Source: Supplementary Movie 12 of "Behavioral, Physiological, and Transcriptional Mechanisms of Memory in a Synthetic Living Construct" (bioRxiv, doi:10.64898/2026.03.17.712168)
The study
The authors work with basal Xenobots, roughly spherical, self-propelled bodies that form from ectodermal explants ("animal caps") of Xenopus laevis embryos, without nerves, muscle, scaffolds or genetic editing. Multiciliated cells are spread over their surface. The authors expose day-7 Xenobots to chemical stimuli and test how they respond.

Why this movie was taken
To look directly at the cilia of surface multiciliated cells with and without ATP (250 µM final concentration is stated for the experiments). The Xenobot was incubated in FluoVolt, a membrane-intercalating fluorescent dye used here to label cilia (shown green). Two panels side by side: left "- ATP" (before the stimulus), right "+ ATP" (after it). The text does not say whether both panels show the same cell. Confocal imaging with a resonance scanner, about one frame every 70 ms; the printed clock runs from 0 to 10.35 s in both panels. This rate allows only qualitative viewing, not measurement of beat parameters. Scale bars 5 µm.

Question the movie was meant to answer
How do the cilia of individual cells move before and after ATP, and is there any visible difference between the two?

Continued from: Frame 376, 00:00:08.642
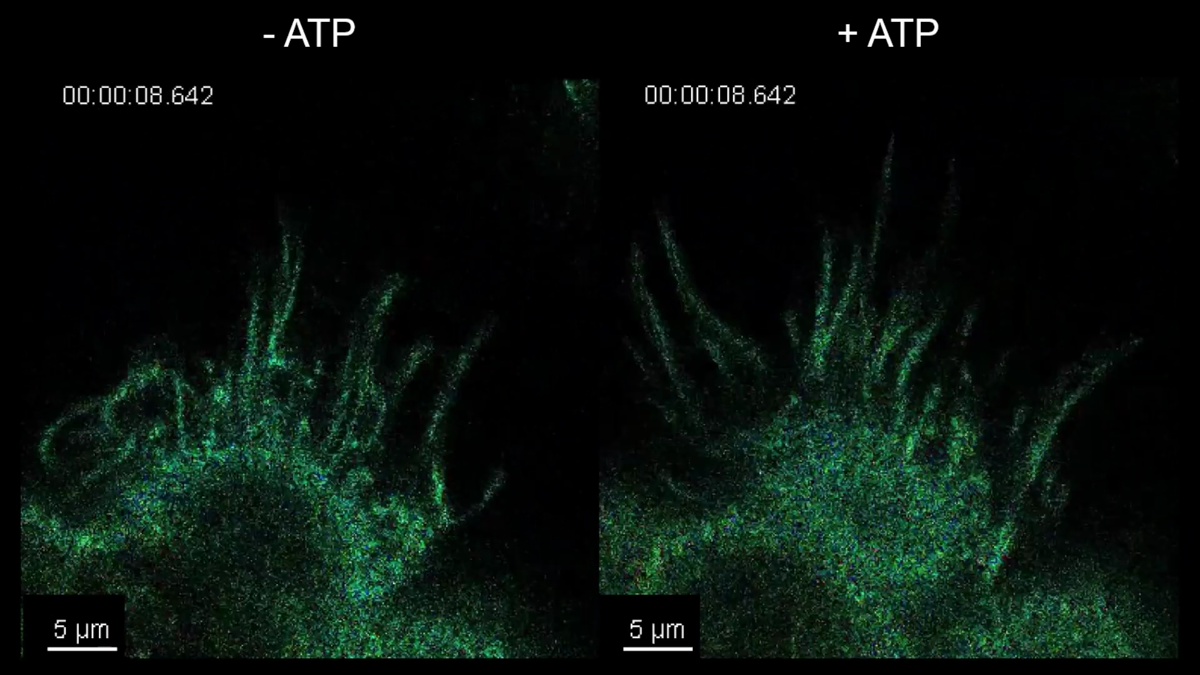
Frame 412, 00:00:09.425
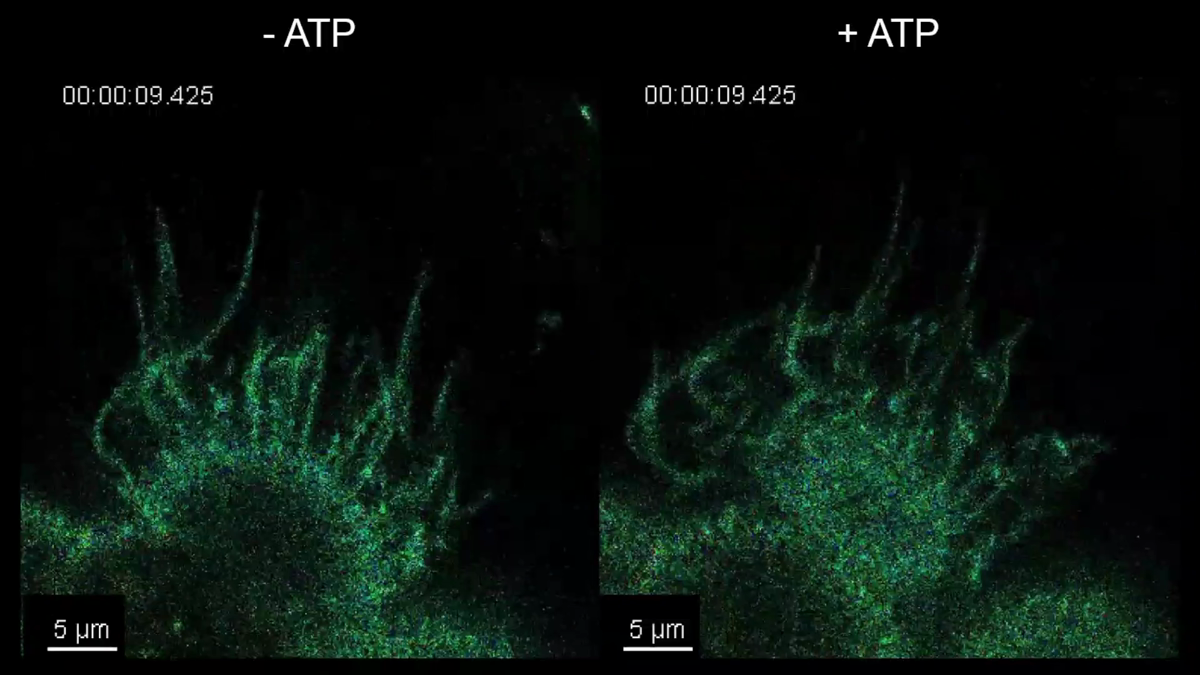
Both cells keep beating, and the tempo difference between their left flanks continues. The + ATP left flank is extended at 8.642 and 8.712 s, looped at 8.784 s, tall at 8.856-8.927 s, looped by 9.139 s, raised at 9.281 s and looped again at 9.425 s. The - ATP flank is folded in most views from 8.642 to 8.784 s, then largely raised from 9.139 to 9.354 s. Such a steady contrast suggests that the two flanks beat at different true rates, but near-period sampling hides which is faster, and a difference between two separate recordings need not be caused by ATP.

In the - ATP cell, upright shafts again shift from mid-crown at 8.642 s to the right crown by 8.927 s, and the left flank stands tall by 9.139 s. This ordered succession supports metachronal phase lags, but its apparent direction and speed may still be aliased.

At 9.425 s some - ATP crown cilia can be traced from near the membrane to tips bent over roughly 8 µm above it, strengthening the view that earlier detached bands were bent outer shafts. Both left flanks also contain loops, so this posture remains common to both conditions.

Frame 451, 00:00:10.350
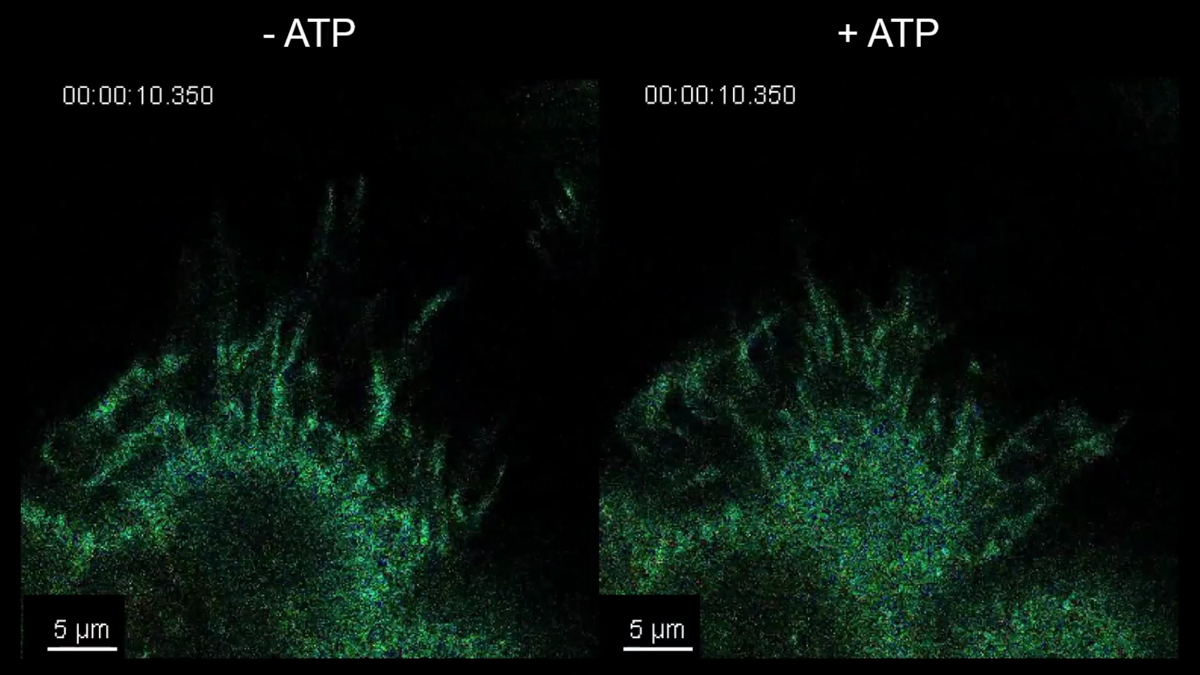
Both cells beat to the end of the recording. Without ATP, left-flank cilia are largely curled at 9.851 s, yet tall shafts stand there by 9.923 s. With ATP, the same region goes from extended towards looped over those same 72 ms. Dynein can therefore switch a flank between these shapes within about one frame interval in either condition. What differs to the end is how often a shape returns: about every 0.3 s in the + ATP left flank, against roughly 2 s, irregularly, without ATP. At this sampling, about 14 frames per second, those apparent tempos imply true beat rates that differ by nearly 3 Hz or more, if both panels were sampled alike, but not which cell beats faster. Regions of the + ATP cell also differ in apparent tempo, so some of the gap may be ordinary variation.

At 10.350 s both left flanks are folded while crown cilia rise above them, again showing several beat phases on one cell. Beyond the - ATP cell, short filaments keep changing number and angle, as a neighbour's beating cilia would.

Over 10 s, then, added ATP neither stops these cilia nor gives them a distinct posture. A calcium-driven change in frequency remains possible, but testing it would need much faster imaging and more cells.

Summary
Multiciliated cells propel this nerveless, muscle-free Xenobot by bending membrane-covered axonemes. Dynein, fuelled by intracellular ATP, slides the microtubules, while extracellular ATP could act only as a signal, probably through purinergic receptors and calcium, as in airway cilia (PMC7218135). Both tufts rearrange between 0 and 0.170 s over nearly still cell bodies and keep beating to 10.350 s. Long, straight cilia alternate with hooked or looped ones, a cycle compatible with extended power and curled recovery strokes, though no single stroke can be followed. Without ATP, the left flank fans outward at 1.453 s, loops by 5.368 s, stands tall at 8.000 s and folds by 10.350 s. With ATP, the left flank passes through the same shapes, but alternates about every 0.3 s throughout, whereas without ATP it returns irregularly, about every 2 s. Other cilia stay extended meanwhile, so each cell holds several beat phases at once. Bases probably stay anchored in apical actin, letting the shafts push water rather than deform the cell.

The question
The movie answers partly. Cilia move vigorously in both conditions, cycling between extension and bending, and I see no ATP difference in posture and no arrest. The shorter + ATP tuft at 5.368 s might suggest weakening, but tall cilia return by 5.580 s and stand there at 8.000 s. The left flanks do differ in apparent tempo, and this lasts the whole recording. Because a typical *Xenopus* stroke is shorter than one 70-ms frame, these tempos are aliased: they suggest that the beat rates differ, by nearly 3 Hz or more if sampling was identical, but not which is faster. Regions of the + ATP cell also differ among themselves, so ordinary variation is possible. Beat frequency and stroke direction remain unresolved, and one cell per condition cannot assign or exclude an ATP effect. The authors report that ATP nearly abolishes Xenobot motion, and in their Supplementary Movie 3 a circling Xenobot comes to rest. Cilia that go on beating here suggest that simple ciliary arrest is not the cause; coordination between cells is not tested by this view.

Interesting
First, neighbouring cilia bend together while crown and flanks differ in phase (5.368, 10.350 s), and without ATP upright shafts repeatedly appear in order across the cell (8.357-8.927 s). This could reflect fluid coupling and metachrony. Confidence is moderate for local coordination but low for a wave's true direction. High-speed imaging at several hundred frames per second, with altered fluid viscosity, would test it.

Second, the left flanks keep different apparent tempos, about 0.3 s with ATP against about 2 s without. Confidence is high for the apparent difference, moderate for a true frequency difference, and low for ATP as its cause. The same high-speed imaging of one cell before and after ATP or vehicle would settle it. Loops also recur mainly on the left flank in both panels, perhaps because aligned basal bodies give one recovery-stroke direction, though dome geometry could mimic this.

Third, the + ATP cell body is more evenly labelled from 0 to 10.350 s. The outlines of the neighbouring cells match closely between panels, so this may be the same cell at a different focal plane, the likeliest explanation. Dye internalisation or, since FluoVolt is voltage-sensitive, depolarisation is possible. Confidence in a biological cause is low. Z-stacks of one cell through ATP addition, with vehicle and voltage-clamp controls, would separate these.

